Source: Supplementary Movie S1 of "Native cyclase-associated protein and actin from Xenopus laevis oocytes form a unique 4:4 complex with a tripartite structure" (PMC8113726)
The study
The authors purify cyclase-associated protein 1 (XCAP1), an actin regulator, together with its bound actin from Xenopus laevis oocyte extracts. They measure the size of the native complex and examine single complexes by high-speed atomic force microscopy (HS-AFM).

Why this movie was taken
It is the basic view of the complex on a bare mica surface in buffer A (100 mM KCl, 20 mM HEPES-KOH, pH 7.2, 2 mM MgCl2), with no extra actin added. There are no cells and no fluorescent markers: colour shows height, brighter being taller, on a 0–9 nm scale. One panel follows the title card; the scan is 80 × 64 nm, 64 × 48 pixels, 66 ms per frame (about 15 fps), with a clock in seconds at lower right. Green and blue arrowheads are author annotations marking events of interest.

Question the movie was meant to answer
What shape does a single native complex have, and do its shape and the heights of its parts change over time?

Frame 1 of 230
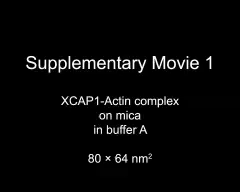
The system is a single native complex of XCAP1 and the actin it carried out of the Xenopus oocyte extract. In other work, CAP proteins recycle actin: the N-terminal half, with an oligomerising coiled coil and helical folded domains (HFDs), works with cofilin to speed subunit loss from filament pointed ends. The C-terminal half, with a WH2 motif and a dimerising CARP domain, binds ADP-actin monomers and promotes their exchange of ADP for ATP, readying them to polymerise again; a CARP dimer can sit between two actins (PMC5951797). Proline-rich, probably flexible segments connect these modules, so one assembly could hold several actins while its parts move relative to one another. CAP–actin assemblies have been reported as 4:4 or 6:6 depending on the source (PMC12363965), which is why the native size and layout matter.

HS-AFM will trace the complex's height on mica every 66 ms, testing whether it has a fixed shape or whether its lobes shift and change height. With no extra actin added, changes should reflect the complex itself and any actin it sheds or recaptures, though mica adsorption and the tip could restrain, push or partly dismantle it. Height cannot name a domain by itself, but the authors' companion movie of actin-free XCAP1, whose lobes stay near 3.5 nm, gives a reference for an arm without actin.

The complex is not yet in view: this frame is only the title card, confirming XCAP1–actin on mica in buffer A, so its starting state remains unknown.

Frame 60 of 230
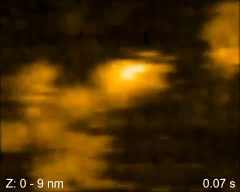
The XCAP1–actin assembly now appears on mica as an uneven, multi-lobed particle rather than one compact globule. One tall lobe, roughly 25 nm across and near the top of the 9 nm scale, is linked through a smaller, lower globule to a spread of low lobes at about half that height. The tip broadens every width, so height is the safer measure.

An actin monomer is only about 5.5 nm across its longest dimension, so the tall lobe probably contains several packed modules, perhaps a CARP dimer holding actin. The lower lobes could be HFDs or other regions lying flatter, joined by linkers too thin to resolve. These are guesses, and some lobes, especially the separate mass at the field's edge, may belong to neighbouring complexes.

Streaks along the tall lobe's edge suggest that part of it moved during the scan or was nudged by the tip. With one scan at 0.07 s, no change in shape or height can be claimed yet.

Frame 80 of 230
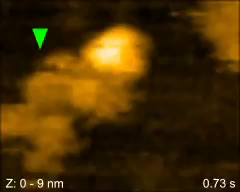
The complex is flexing on the mica: its tall lobe spreads and appears lower, then becomes compact again and swings around the low body, consistent with modules tethered by flexible linkers. The lobe breaks into streaked, intermediate-height pieces between 0.26 and 0.46 s, then is near the top of the scale again at 0.59 and 0.73 s.

With no actin added, that quick recovery argues against simple actin loss and replacement. Rolling or tilting of the lobe, or movement faster than the scan, fits better; tip contact could contribute.

The central globule and the outer lobe, marked by the arrowhead from 0.46 s, stay at about half the tall lobe's height. A three-part layout emerges: perhaps HFDs in the middle and two CARP-containing arms, the taller possibly still holding actin and the lower one lacking it.

Correcting the earlier view, much of the spread of low lobes is probably a neighbouring particle: a clear gap separates it at 0.46–0.59 s, although it touches again by 0.73 s.

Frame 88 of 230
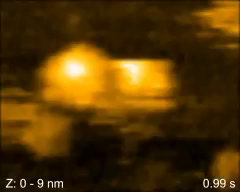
The complex converts from one tall lobe to two, and the simplest reading is that its low arm has taken up actin. At 0.79 s a tall lobe lies over the outer, formerly low side while height streaks toward the other side. From 0.86 s two tall lobes sit together, and by 0.99 s they are separate, with peaks about 20 nm apart near the top of the scale. The neighbouring particle stays low, arguing against a general height shift.

The complex now has a second lobe about 8 nm high, where the low arm had stood at only about 3.5–4 nm. In the authors' companion movie of actin-free XCAP1, arms and core all stay near 3.5 nm, so the low arm looked empty and the tall one looks loaded. The authors' arrowhead marks this low arm as the site where actin binds a CARP domain. Binding itself could easily fit inside one scan; with none added, the actin probably came from other complexes that had shed it, which is a guess. No monomer is seen arriving, so tilting up of the arm, splitting of the original tall lobe or a tip push remains possible.

The low body stays below the pair until 0.92 s, then largely fades, leaving a lower bridge between the lobes. The central HFD region may have shifted there or become too mobile to trace.

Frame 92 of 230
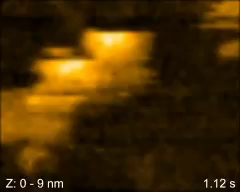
The complex keeps both arms but rearranges them, going from two tall lobes to one and back to two within 0.13 s. At 1.06 s only one lobe is near the top of the scale; the other side is a spread of intermediate height, with a lower strip trailing outward. By 1.12 s two tall lobes return in a diagonal arrangement, with peaks about 16 nm apart, slightly closer than before.

Such fast recovery again favours tethered arms tilting, rolling or repacking over actin leaving and rebinding. The abruptly cut lobe edges suggest jumps between scan lines, so the single-tall state may partly be a lobe caught mid-move, and tip pushing remains possible. Which arm is which cannot be followed securely.

A lower region, about half as tall, reappears beside and below the pair. This supports the central body, perhaps containing HFDs, having shifted or blurred rather than been lost. One arm now abuts the neighbouring low particle, making that boundary uncertain.

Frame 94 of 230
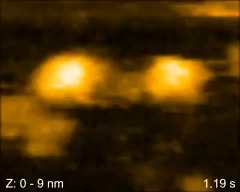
The complex opens into an extended dumbbell, with two tall arms held apart by a low middle. Between 1.12 and 1.19 s, the distance between peaks more than doubles, from about 16 to 35 nm. If the nearest lobes are matched, one arm stays almost in place beside the neighbouring low particle while the other swings out by about 23 nm within one scan. Such a jump fits a tethered module briefly releasing from mica and landing elsewhere, although the tip could have pushed it.

Both arms remain about 8 nm high even when far apart, so neither needs to lie on the other to be tall. Each is about twice as tall as any lobe of actin-free XCAP1 in the authors' companion movie, so each is probably a CARP–WH2 arm carrying actin, although height does not count the actins.

A patchy bridge, well below half their height, now spans the gap. It probably includes the HFD body and linkers, supporting the earlier three-part layout and arguing against two unrelated particles drifting apart.

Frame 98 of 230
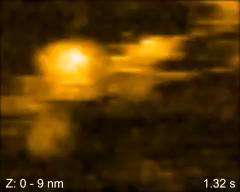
The complex pulls back from its stretched state while one arm stays anchored and the other becomes highly mobile. The distance between peaks falls from about 35 nm at 1.19 s to roughly 24 nm at 1.25 s, and is about 26 nm at 1.32 s, so the wide dumbbell was a brief excursion that the linkers allow.

The arm beside the neighbouring particle remains compact and tall. The outer arm first breaks into offset streaks, then shows only a shrunken tall part with thin streaks below. Because the anchored arm is smooth along many of the same scan lines, the streaking probably reflects real jumps of the outer module within milliseconds, perhaps as its grip on mica loosens; tip dragging could contribute. Its reduced height at 1.32 s is therefore poor evidence for actin release.

A low body persists between and below the arms, strengthening the idea of a separate central region, probably HFD-containing, to which both arms are tethered.

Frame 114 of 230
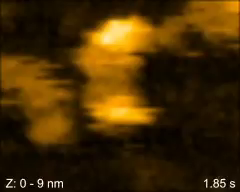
The complex keeps reaching out and pulling back while its linkers hold, then folds up and swings to a new orientation on the mica. The arms stretch to about 37 nm between peaks at 1.45 s and draw in to about 21 nm by 1.58 s. At 1.78 s they fold to about 13 nm, one now beside the other across the former axis, and they are about 26 nm apart again at 1.85 s. The wide dumbbell is therefore a recurring reach, not a single excursion as I suggested.

The arm I called anchored also moves: it breaks into offset pieces at 1.39 and 1.45 s, is compact at 1.72 s, and between 1.78 and 1.85 s both arms shift about 15 nm together, opening a clear gap from the low neighbour. Both arms thus seem to bind mica transiently, making actin loss an unnecessary explanation for their height dips, which stop at about 5.5–7 nm.

A continuous body, about half the arms' height, now joins them end to end. It supports a central, probably HFD-containing core between two mobile, probably CARP-containing arms, though the tip may have helped turn the assembly.

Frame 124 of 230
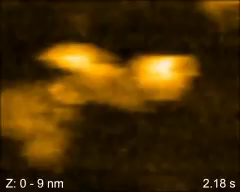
The complex pivots on the mica as a linked unit. Its arm-to-arm axis turns by about 60° between 2.11 and 2.18 s, after roughly 0.25 s of smaller arm movements. Matching nearest lobes, one arm moves about 11 nm and the other about 18 nm in that scan. The low neighbour shifts only a few nanometres, so drift explains little of the turn.

Before the turn, the arms draw in to about 21 nm at 1.98 s, reach out to about 31 nm at 2.05 s and return to about 22 nm at 2.11 s. They end about 29 nm apart. The upper arm is streaked and reduced at 2.05 s, but still about 6–7 nm high, and is above 8 nm one scan later, again favouring motion over actin exchange.

The half-height core remains visible throughout and finally lies below the line joining the arms. This bent layout suggests flexible hinges on a probably HFD-containing centre. Probably both arms briefly lost their hold on mica, perhaps with a tip push.

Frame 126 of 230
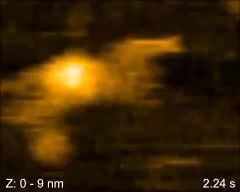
One arm of the complex lets go of its position while the other stays planted, so a scan after the pivot the assembly is lopsided. The far arm, tall at 2.18 s, has left that site by 2.24 s. Only a flat, half-height strip remains about 8 nm away, cut off after roughly four scan lines. It was probably caught for just a few milliseconds before jumping again, so its low height does not show actin loss.

The other arm shifts about 5 nm and becomes rounder and taller, probably by tilting upright or repacking. The missing arm may instead have landed partly on top of it, which one scan cannot exclude.

The low core still reaches from the tall arm to the strip, suggesting that the mobile arm remains tethered. Faint streaks beside the core, and on bare mica farther off, could be brief visits by this arm, loose molecules or noise. The neighbour's outer globule barely moves, ruling out bulk drift, though its upper part is now streaked and probably mobile too.

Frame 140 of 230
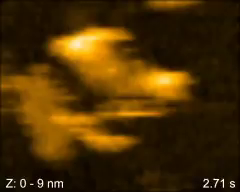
The complex folds its arms together, then swings round its core and opens into a new layout. At 2.31 s the far arm is tall again near the strip, so it had remained tethered, and my suggestion that it had landed on its partner is weakened. The peaks close from about 32 nm to 11 nm by 2.44 s. One scan later the arm axis has turned to run roughly across its former direction.

From 2.51 to 2.64 s a curved, half-height body joins the arms in a C shape, so this bend outlasts a single scan. It is strong support for a central, probably HFD-containing core with a hinged, probably CARP-containing arm at each end. By 2.71 s the C has opened, with both arms tall and about 31 nm apart.

Cut-off pieces beside the low neighbour at 2.71 s may be the nearer arm caught again as it jumped, or mobile parts of the neighbour. The neighbour's outer globule stays put, so drift cannot explain the turn, though tip pushing could contribute.

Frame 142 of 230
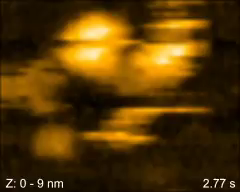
The complex draws in from its open layout and bends into a shallow U, with both arms tall and the half-height core below and between them. The arm peaks close from about 31 to 26 nm in one scan. Nearly all the swing comes from the arm farther from the low neighbour, which moves about 8 nm toward its partner's level. Offset, cut-off strips just beyond this arm may record its jumps, though a loose molecule is also possible.

The partner looks double-peaked, but the notch is only a line or two thick, about 1–3 ms. It more likely reflects a brief arm movement or loss of tip tracking than two resolved CARP or actin subunits.

Streaked pieces beside the neighbour recur while both arms are accounted for, weakening my idea that they were the nearer arm. They are probably a mobile part of the neighbour, whose outer globule now stands apart from its upper mass, or a third module of this complex.

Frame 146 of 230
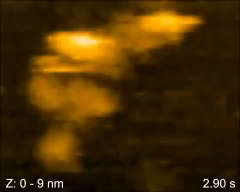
The complex swings its outer arm again while its core keeps hold. By 2.84 s the arm farther from the low neighbour has moved about 15 nm, partly out of the scan, while its partner shifts only about 4 nm. At 2.90 s the arms are about 28 nm apart, with the half-height, probably HFD-containing core bridging them.

The outer arm is now smaller and lower, with a ragged tip. It may be mid-jump or starting to lose actin; only a low state that persists would favour actin loss.

Intermediate-height strips appear between the near arm and the neighbour in both scans, probably an arm's brief visits or a mobile module. The pieces seen beside the neighbour at 2.77 s are gone, so they were transient.

The neighbour's upper mass moves inward and shows two low lobes, with the outer globule still separate. This three-lobed particle could be another CAP assembly with little or no actin, though height cannot prove that.

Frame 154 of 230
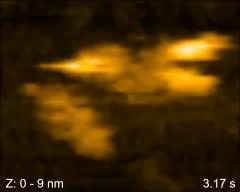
The complex folds up, reopens and then spreads into a fork, suggesting that its outer arm is not a single rigid unit. From 2.90 to 2.97 s the peaks close from about 29 to 13 nm, and both stand tall, weakening my idea that the outer arm was starting to lose actin. At 3.04 s only one tall, round lobe remains beside a half-height region with streaks. By 3.10 s an outer arm is tall again, about 28 nm away.

By 3.17 s this arm has two tall prongs about 11 nm apart, both joined to the half-height core. A thinner split was present one scan earlier, so two tethered submodules, perhaps parts of a CARP–actin assembly, are more plausible than I allowed at 2.77 s. One arm jumping away and back within milliseconds remains possible. The opposite arm is flattened and streaked, probably caught moving.

The neighbour's outer globule shifts inward, forming a continuous diagonal body; it too is flexible but stays low.

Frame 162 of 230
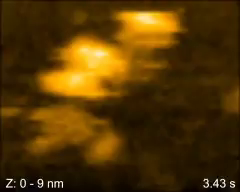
The complex refolds, stretches and then swings into a bent, three-lobed layout, as though either arm can split or be caught twice. By 3.23 s the fork has closed into one round lobe, with the arm peaks about 21 nm apart. They open to about 32 nm at 3.30 s and 33 nm at 3.37 s, with the half-height, probably HFD-containing core between them.

At 3.43 s the outer arm has moved about 16 nm, and two tall lobes about 11 nm apart occupy the opposite arm's site. They could be CARP–actin submodules, but the abrupt edge between them fits one arm, or the cut-off outer arm, being scanned twice as it jumped. This weakens my reading of the fork as two submodules of the outer arm.

The core is now faint and streaked, probably moving or under the lobes. The neighbour also changes shape but stays low; low globules appearing at the field edge may be its own tethered parts or other particles.

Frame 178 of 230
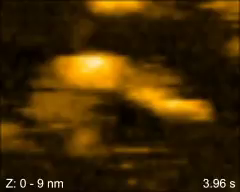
The complex keeps one arm planted while the other repeatedly folds in and reaches out, then swings to the opposite side of the core. The doubled lobe near the low neighbour becomes one mass by 3.50 s and stays a single compact arm afterward, favouring one arm caught twice at 3.43 s over two submodules. The arm peaks separate from about 18 nm at 3.56 s to 27 nm at 3.76 s, then close to 10 nm at 3.83 s.

By 3.96 s the outer arm's highest part lies about 29 nm from its partner, having moved some 30 nm in two scans while the planted arm shifted only about 3 nm. The half-height, probably HFD-containing core reappears beside the folded arms and then bridges the spread ones, so it probably acts as a hinge.

The outer arm is now flattened and stepped, but at up to about 6.5 nm it is still above the low state; it is probably still moving, perhaps helped by the tip. The tall piece at the field edge could be its earlier position in this scan, but pieces there at 3.70 and 3.83 s, when both arms were visible, also suggest another particle.

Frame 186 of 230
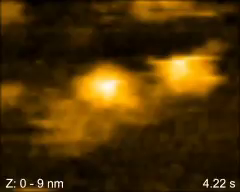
The complex's near arm creeps while its outer arm keeps reaching and folding. At 4.03 s the outer arm is caught as offset pieces about 14 and 24 nm from its partner, and at 4.09 s as short cut-off strips. It is tall by 4.16 s, with the peaks only about 10 nm apart, then swings out to about 25 nm by 4.22 s and stays tall. The flattened state at 3.96 s was therefore probably motion too fast for the scan, not actin loss.

The near arm stays compact but shifts about 9 nm in small steps, so "planted" was too strong; it seems to slide or re-grip mica. Drift is an incomplete explanation, because the low neighbour moves little overall, though it splits and merges its lobes. Tip pushing could contribute.

The probably HFD-containing core shows as a half-height patch beside the arms, now only a faint bridge below the gap. Edge pieces recurring with both arms in view favour separate particles there.

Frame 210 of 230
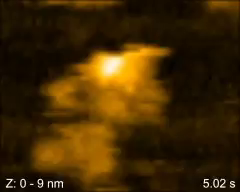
The complex changes state: one of its two tall arms collapses to low height and, for the first time, does not quickly recover, most likely because it has lost its actin. At 4.36 and 4.49 s both arms are tall, about 20 nm apart, and at 4.55 s the marked near arm is still compact, round and about 8 nm high while the other swings round to its far side. One scan later, at 4.62 s, the marked arm's site holds only a lower, streaked patch with a new globule about 3.3 nm high beside it. Through 5.02 s that globule stays at about 3.3–4 nm.

A low state lasting roughly 0.4 s meets the test I set earlier. The globule also matches the roughly 3.5 nm lobes in the authors' companion movie of actin-free XCAP1, and their arrowhead marks this arm as losing actin from its CARP domain. No departing monomer is seen, and height does not tell whether one or two left. Tip contact may have helped, and strong adsorption to mica can promote partial disassembly (PMC12363965). Unpacking of the arm with actin still bound is less likely but not excluded.

The remaining tall lobe roams widely and by 5.02 s has swung across the core to near the low arm. The low globule can be followed meanwhile, so the arms need not have exchanged heights. The second tall piece at the field edge at 4.69 s is probably this arm caught before a jump, or another particle. The neighbour stays low, arguing against a general height shift.

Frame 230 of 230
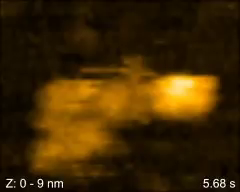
The complex stays in its one-tall, one-low state to the end, while the remaining tall arm keeps swinging. That arm reaches out at 5.35 s, becomes streaked farther back at 5.41 s, and is compact about 25 nm from its 5.02 s position by 5.68 s. Two tall pieces about 13 nm apart at 5.54 s meet at an abrupt scan-line edge, so they are probably this arm caught twice, not the second arm recovering.

At 5.35 s the layout is clearest: a low outer globule, a half-height, probably HFD-containing core and the tall arm, spanning about 42 nm. This resembles the opening layout, before the low arm rose, as if the complex had gained actin on one arm and then returned to having one loaded arm. The low state has now lasted about 1 s, whereas earlier dips reversed within a few scans, and the globule stays near the roughly 3.5 nm of actin-free XCAP1. Actin loss is therefore the best-supported reading. The early rise suggests that such loss is reversible, but no rebinding follows here, and lasting unpacking cannot be ruled out by height.

The low globule finally merges with the neighbour, leaving their boundary uncertain. Overall, the complex has no single fixed shape, though mica and the tip may influence its motion.

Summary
The native XCAP1–actin complex behaves as a flexible assembly. Two mobile arms, probably CARP dimers that carry actin when tall, are tethered to a half-height core that probably contains HFDs. One arm was tall and the other low until about 0.73 s. A second tall arm appeared between 0.79 and 0.99 s, most simply by actin binding to the low arm. The two tall arms stretched into a dumbbell at 1.19 s (peaks about 35 nm apart), then repeatedly folded to about 10–13 nm and reached out again, to at most about 37 nm. The assembly turned at 1.72–1.85 s, pivoted between 2.11 and 2.18 s and held a C shape from 2.51 to 2.64 s. Dips in arm height while both arms were loaded reversed within a few scans, fitting tilting or jumps during a scan better than actin exchange. Between 4.55 and 4.62 s one arm dropped from about 8 nm to about 3.3 nm and stayed low to the end, at 5.68 s, while the tall arm kept swinging; this most likely is actin dissociation. Such tethering could let one CAP assembly handle several actins, but the movie shows no nucleotide exchange or recycling.

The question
The movie answers this largely. It clearly shows that the complex has no single fixed shape: it is elongated and multi-lobed, with up to two tall arms of about 8 nm and a core about half as high. The dumbbell at 1.19 s (frame 94), lopsided form at 2.24 s (126), C shape at 2.51–2.64 s and bent form at 3.43 s (162) show the changing layout. Lobe heights also change: one tall lobe became two by 0.99 s (88), and only one is present from 4.62 s to 5.68 s (230). In the authors' companion movie, actin-free XCAP1 has the same arms-and-core layout but every lobe stays near 3.5 nm, so tall arms are best read as actin-loaded and low ones as empty. The authors' arrowheads mark the early rise as actin binding to a CARP domain and the late fall as its release. Later work from the same group likewise assigns the two lateral arms to dimeric CARP domains (PMC12363965). No actin is seen arriving or leaving, and the number of actins per arm, the tip's contribution and how typical this one complex is remain unresolved.

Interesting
1. The arms switch between tall (about 8 nm) and low (about 3.5 nm) states, each lasting much longer than a scan. I am fairly sure of the two states and moderately sure that they are actin-bound and actin-free. The source of the actin gained with none added is unknown; it may be actin shed by other complexes. Compare dwell times at several added ADP-actin concentrations, with CARP mutants that cannot bind actin, and with labelled actin.

2. The core acts like a hinge, letting the arms fold to about 10 nm and reach about 37 nm (1.45 s). This could help CAP capture or pass on actin. I am fairly sure of the tethered motion, but mica or the tip may drive it. Vary tip force and surface, shorten the linkers, and measure distances in solution by single-molecule FRET.

3. The neighbour stays low, at the height of actin-free XCAP1 lobes, yet changes its lobes and finally touches the complex's low side (frame 230). It could be CAP without actin, or a fragment left by disassembly on mica. I have low confidence. Image more such particles, and see whether they turn tall when actin is added.

